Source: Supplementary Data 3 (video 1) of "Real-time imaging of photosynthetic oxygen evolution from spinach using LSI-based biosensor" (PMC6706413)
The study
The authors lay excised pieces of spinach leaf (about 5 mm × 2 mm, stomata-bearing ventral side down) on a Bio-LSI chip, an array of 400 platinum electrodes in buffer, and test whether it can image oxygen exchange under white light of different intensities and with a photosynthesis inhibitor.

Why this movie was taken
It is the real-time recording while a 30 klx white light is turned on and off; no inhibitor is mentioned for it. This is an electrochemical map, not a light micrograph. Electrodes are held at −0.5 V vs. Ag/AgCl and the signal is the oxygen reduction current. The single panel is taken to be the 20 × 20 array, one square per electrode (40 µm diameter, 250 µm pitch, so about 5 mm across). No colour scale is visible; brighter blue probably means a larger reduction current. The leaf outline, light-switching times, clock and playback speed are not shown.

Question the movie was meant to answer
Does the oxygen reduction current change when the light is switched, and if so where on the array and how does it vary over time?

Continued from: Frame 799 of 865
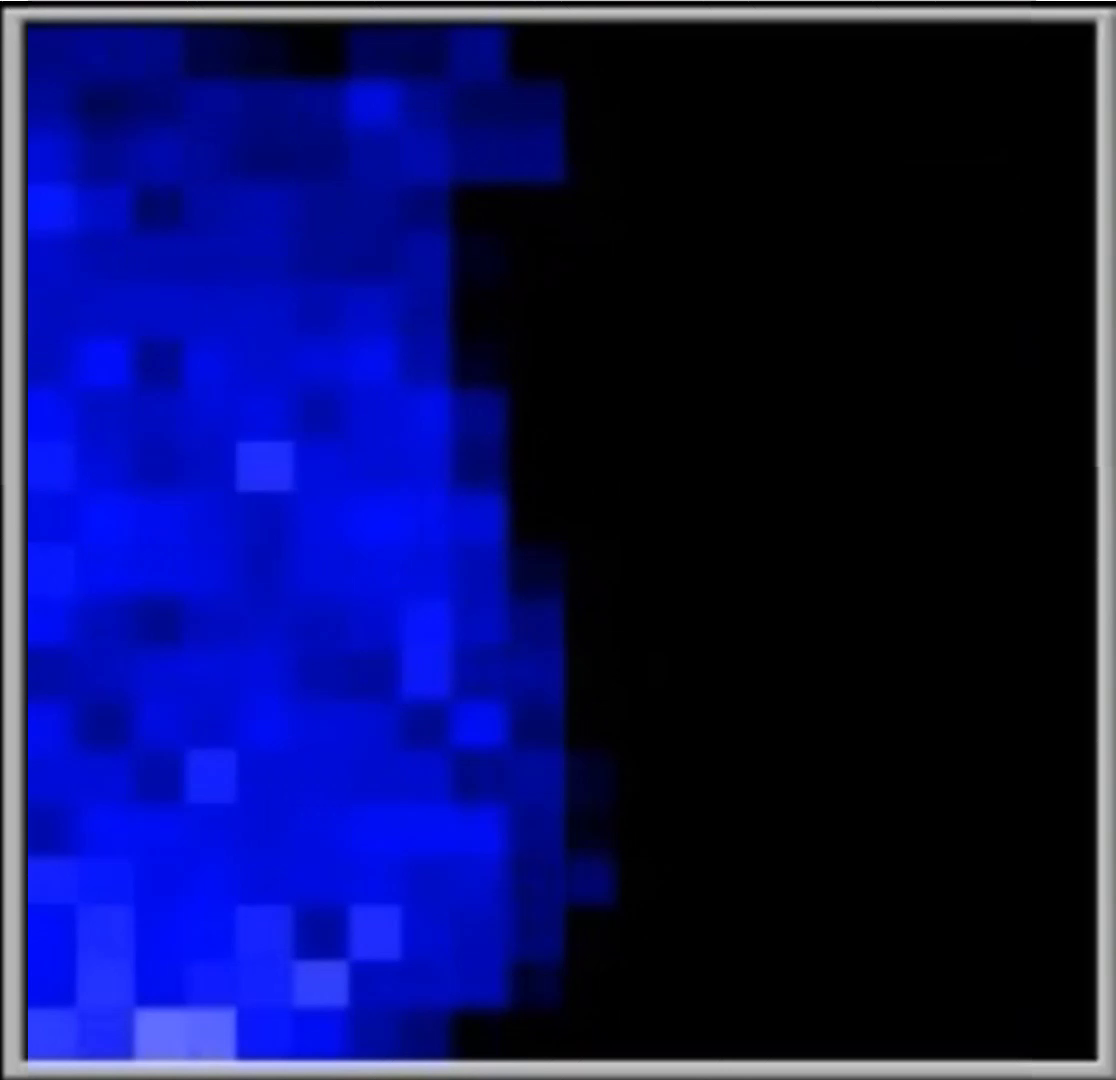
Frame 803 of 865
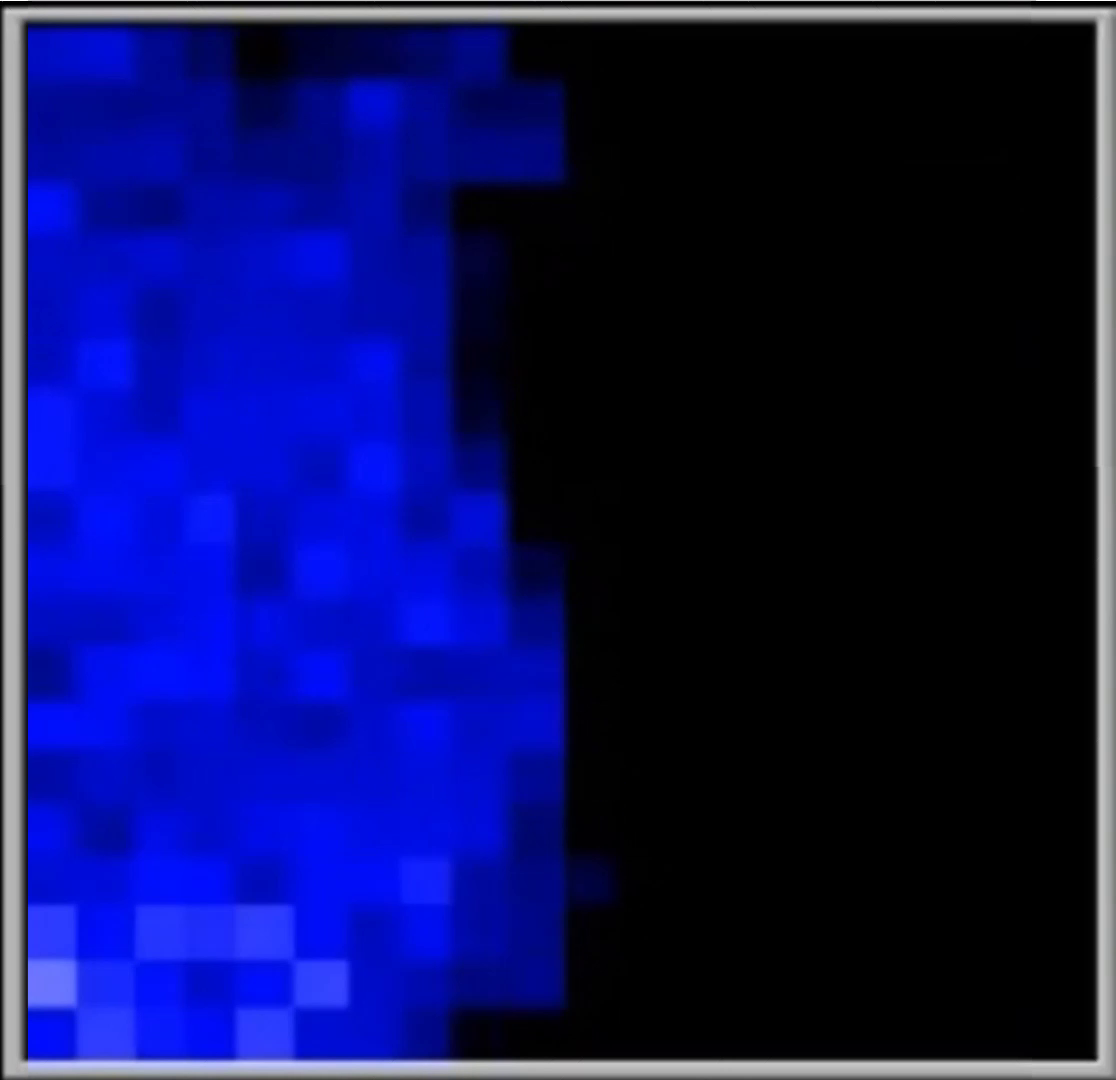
The leaf piece shows no visible change in net oxygen exchange: the excess oxygen beneath it persists, with supply and loss still close to balance. Individual electrodes under the interior brighten or darken by about as much as they do between consecutive readings, and neither the end-to-end gradient nor the border with the bare array moves beyond a few flickering electrodes. A light switch acting on photosystem II should push neighbouring tissue the same way, so these mixed changes give no evidence of one, though so short an interval could miss the start of a slow response.

The early-responding corner still holds the highest readings as a group, while the brightest electrodes within it change places. The regional excess therefore probably reflects oxygen retained or released there, and the reshuffling is mostly readout noise, since dissolved oxygen should not jump so sharply between neighbours.

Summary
Spinach mesophyll splits water in the light, releasing oxygen that mitochondria, diffusion and the electrodes remove. Reduction current reports the balance in the thin buffer layer under the leaf piece. The file gives no clock, so times are frames of 865. Every electrode read at the bottom of the display until about frame 7, when current appeared along one margin and the adjoining end. By frame 53 nearly the whole piece was a net source, its interior trailing the margin. Current passed half its plateau near frame 67 and 90% near 133, and was almost level from about 165 to 419, while the far end weakened slowly after 295. From about 420 oxygen fell along the whole piece, as expected if water splitting stopped or slowed sharply. Most of that drop was over by 451, and current then stayed near half its plateau, if the display scale is even, through 803. Bare electrodes stayed near zero throughout.

The later part is not one continuous recording. Frames 559–571 repeat 475–487, 653–659 repeat 449–455, and 713–725 repeat 639–651. After 803 the movie jumps back: 805–819 are frames 69–55 in reverse, and the remaining frames run back to a nearly empty map. That final darkening is the opening rise played backwards, not a second drain.

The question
The movie answers this partly. Reduction current changes strongly, almost entirely within the leaf's footprint: one rise from about frame 7, a plateau, and one fall from about 420 to a lower level. The stronger half and interior change most, the far end less, and the bare array not at all. One rise and one fall fit light coming on and then going off, but switching times are not shown, so that link is inferred. The small rises near 559 and 653 are repeated readings, and the one-reading jumps near 475, 489 and 667 are probably playback or readout breaks; none shows another light switch. Because stretches are repeated, the movie cannot show how long the lower level really lasted. Without a colour scale or clock, rates cannot be calculated.

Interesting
The rise was slower than the fall: the 10–90% change took about 110 frames going up and under 30 coming down. Carbon fixation can take several minutes to reach its steady rate after light comes on (PMC12177295), whereas water splitting stops at once in darkness, which could explain this. Confidence is moderate, because playback speed and display scaling are unknown. Repeating light pulses on an already induced leaf should shorten the rise, with chlorophyll fluorescence as a check.

The fall was incomplete, stopping about halfway. Incomplete draining, stored gas, weaker light, residual photosynthesis or altered electrode response could explain it, and the repeated frames leave the time for draining unknown. The excess is clear; its cause is uncertain. An unedited, time-stamped recording with longer confirmed darkness, with and without DCMU (a photosystem II blocker), would help separate these.

The bare-array border rose first and, after the plateau, fell first and kept proportionally less, while the interior was later on the way up and held most at the plateau, and the early-responding corner held most at the end. This could mean early escape at cut edges, then retention under the tissue. I am fairly sure of the pattern, less of the mechanism. Sealing the edges, varying the leaf-to-chip gap and mapping stomata would test it.

